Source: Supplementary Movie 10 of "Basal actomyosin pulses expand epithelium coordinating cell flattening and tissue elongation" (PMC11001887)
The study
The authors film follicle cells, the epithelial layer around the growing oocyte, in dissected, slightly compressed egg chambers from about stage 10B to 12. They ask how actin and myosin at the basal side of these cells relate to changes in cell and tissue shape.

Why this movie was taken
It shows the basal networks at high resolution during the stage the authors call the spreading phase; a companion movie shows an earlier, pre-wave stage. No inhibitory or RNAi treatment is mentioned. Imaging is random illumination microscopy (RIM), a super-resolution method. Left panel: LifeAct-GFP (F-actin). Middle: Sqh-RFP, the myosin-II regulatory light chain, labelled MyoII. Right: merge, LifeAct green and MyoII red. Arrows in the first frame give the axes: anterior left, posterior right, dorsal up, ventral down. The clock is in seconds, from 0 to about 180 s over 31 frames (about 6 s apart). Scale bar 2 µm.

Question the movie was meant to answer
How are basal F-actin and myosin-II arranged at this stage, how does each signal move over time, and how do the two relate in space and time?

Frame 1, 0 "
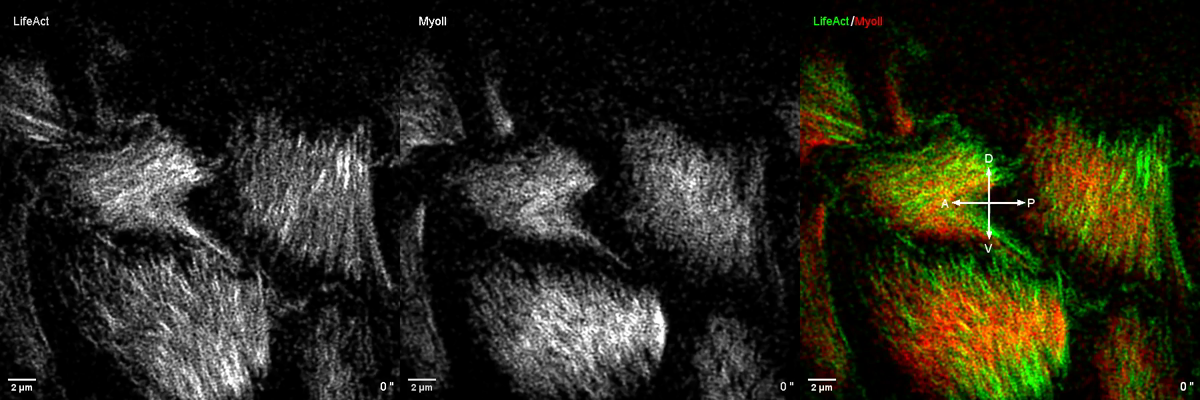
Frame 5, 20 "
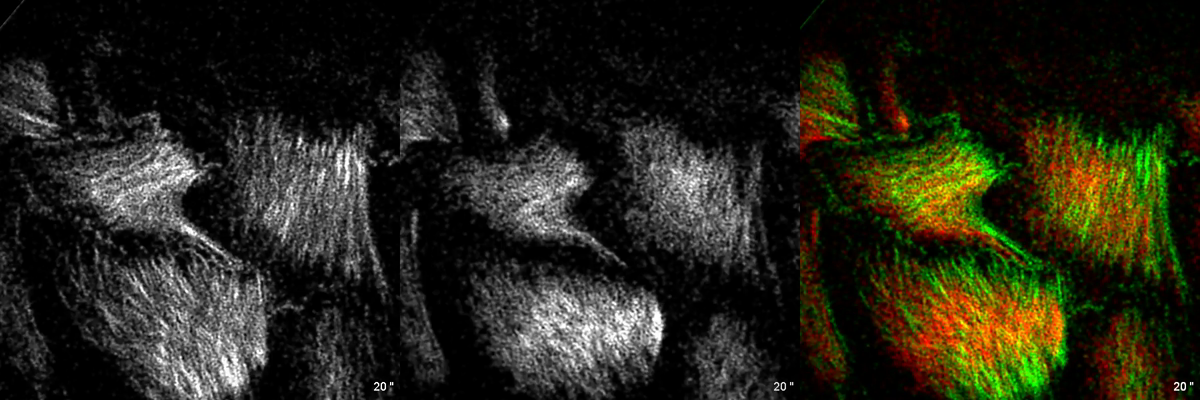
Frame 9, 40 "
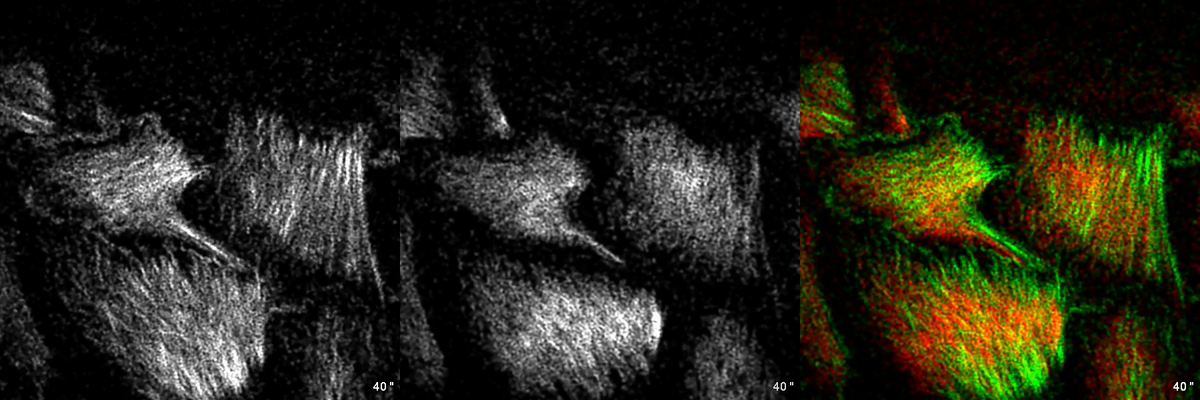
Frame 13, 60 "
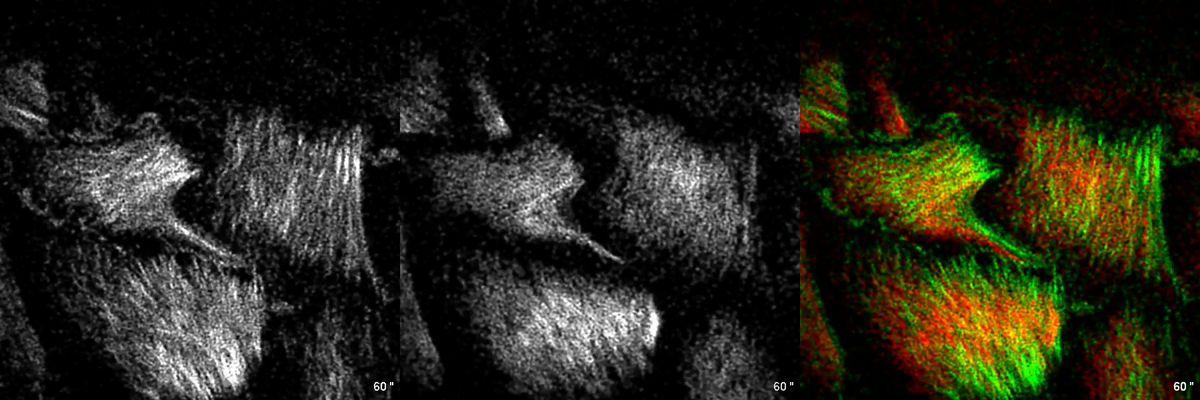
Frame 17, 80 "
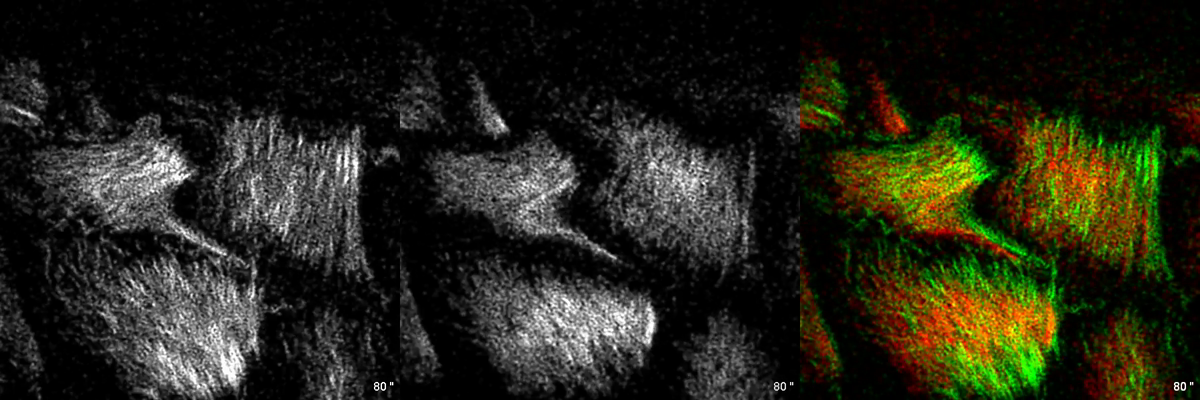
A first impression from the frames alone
A Sqh-rich wedge with little LifeAct grows while neighbouring sheets change slowly. Seen in frames: a thin Sqh column with a bright ventral end becomes a broad, bright wedge by about frame 22, with very little matching LifeAct. Every other Sqh-rich area in the field has actin bundles under it. Established knowledge: myosin-II normally assembles on F-actin. Inference: it could be the corner of a cell moving into focus or spreading into vacated basal space, a cell with low LifeAct expression, or myosin on actin that LifeAct labels poorly. Growth in one channel only is hard to explain by focus alone unless that cell lacks LifeAct.

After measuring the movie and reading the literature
A growing myosin wedge with dim actin
In one fly egg-chamber movie, one wedge of myosin roughly doubles in about two minutes and then fades slightly, over actin label that is weak but not absent; whether that cell lacks actin or just lacks the label cannot be told.

Follicle cells spreading over the oocyte carry basal sheets of actin bundles and myosin II. The reader saw a myosin wedge growing with little actin between two sheets.

First, what cannot be settled or went against my reading. No phalloidin, membrane marker or stack exists here, so the wedge's cell and real F-actin level are unknown. LifeAct in a fixed box around the wedge falls (59 to 36), whereas the paper's pulses raise both markers together. Under 3 minutes covers one rise and a 15% fall, not a cycle. Edge sharpness gave a mixed result on focus.

What is seen, in 1 wedge of 1 movie: segmented Sqh doubles (52 to 112) and slips to 96; in a fixed box the gain is 1.5-fold. Growth precedes the movie's noise drop, so it is not made by denoising. LifeAct is low but not absent: after channel registration, the LifeAct/Sqh ratio is 0.41 early and 0.32 late, against 0.67-1.23 in five large Sqh areas, and LifeAct correlates with Sqh within the wedge region (0.65-0.85). The deficit is present from the start. Low-ratio patches also occur elsewhere: 2 of 8 Sqh-rich components early here, counting the wedge, and 2 of 10 in pre-wave Movie 9.

The likeliest account, about even odds, is an ordinary myosin rise in a cell whose LifeAct signal is low. The reporter is a slbo-promoter transgene, and LifeAct brightness ranges 1.8 to 2.8-fold across Movie 4, but that reading of the deficit is an inference. Focus, or real F-actin-poor assembly, remain possible.

A separate point deserves checking. In Movie 10 the two channels match best with Sqh about 7 px down and 8 px left of LifeAct, roughly 0.8 um; in Movie 9 about 1 px. An injected shift is recovered in 5 of 5 regions, and real offsets are stable in 3 of 5. Those three all point down-left but differ by up to about 10 px, more than one rigid translation would give. Registration error is plausible with two cameras, but a non-rigid or biological component is not excluded; two movies cannot decide. The paper reads a missing central correlation peak as F-actin/myosin separation (Fig. 6g, spatial n=1). The raw movie gives a similar curve, and correction restores only a shallow peak. So the offset is a caution, not a refutation.

Verdict: a real but single and probably ordinary event. Decisive: phalloidin with a membrane marker, a registered stack and longer filming.

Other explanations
1. Focal or curvature effect: a tilted or lateral cell edge sampled differently by the two channels (about 25%). For: the anterior-dorsal cell's signal leaves at the same time, and no stack is shown. Mixed to against: if the wedge were coming into focus its edges should sharpen; edge-width proxy goes 6.0 -> 5.3 px on the right, 8.3 -> 10.5 on the left, and 6.4 -> 10.5 -> 6.8 at the base. This does not rule out axial movement.
2. Real F-actin-poor myosin assembly, or F-actin that LifeAct labels poorly (about 20%). For: low ratio survives registration and falls 0.41 -> 0.32; fixed-box LifeAct falls. Against: LifeAct does correlate spatially with Sqh in the wedge. Bleaching was corrected in processing; whole-field means are nearly flat here (LifeAct 41.8 -> 41.0, Sqh 37.9 -> 36.1), so global correction does not explain the ratio fall.
3. Display, denoising or compression as cause of growth (under 5%): growth starts before the noise drop and is in both the Sqh panel and merge red.
4. Channel offset alone (under 5%): low ratio remains after shifting.

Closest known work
PMC11001887 (source, opened): nearest; basal Sqh pulses, with F-actin, in spreading follicle cells. Left as new: one LifeAct-poor wedge whose Sqh doubles, not singled out in passages or figures read. PMC9556596 (opened, passages): made slbo::LifeAct-GFP from a Slbo promoter vector, used in border cells; does not report cell-to-cell variation in follicle cells. PMC7263567 (opened, passages): integrin-mutant cells have actin protrusions without myosin, the opposite arrangement. PMC5865161, PMC5399299, PMC4759631 (search openings only, not opened): basal myosin oscillation in follicle cells. 5 searches used.

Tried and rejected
Rejected: noise drop or compression as cause of growth; complete lack of LifeAct; uniqueness; channel offset as whole cause. Withdrawn from first draft: that LifeAct clearly rises and falls with Sqh (mask-size effect; fixed box falls), and that wedge sharpness is unchanged (now measured and mixed). Failed measurements: tail-ridge tracking (search window caught another cell); wedge-region fine-texture offset (unstable); bottom-cell offset (near search limit, then changes sign). The wedge's smoothed correlation of 0.92 at (5,-4) in late frames is tempered by an edge-of-window peak in the middle third. Movie 12 offset is uninformative since Talin sits at fibre ends.

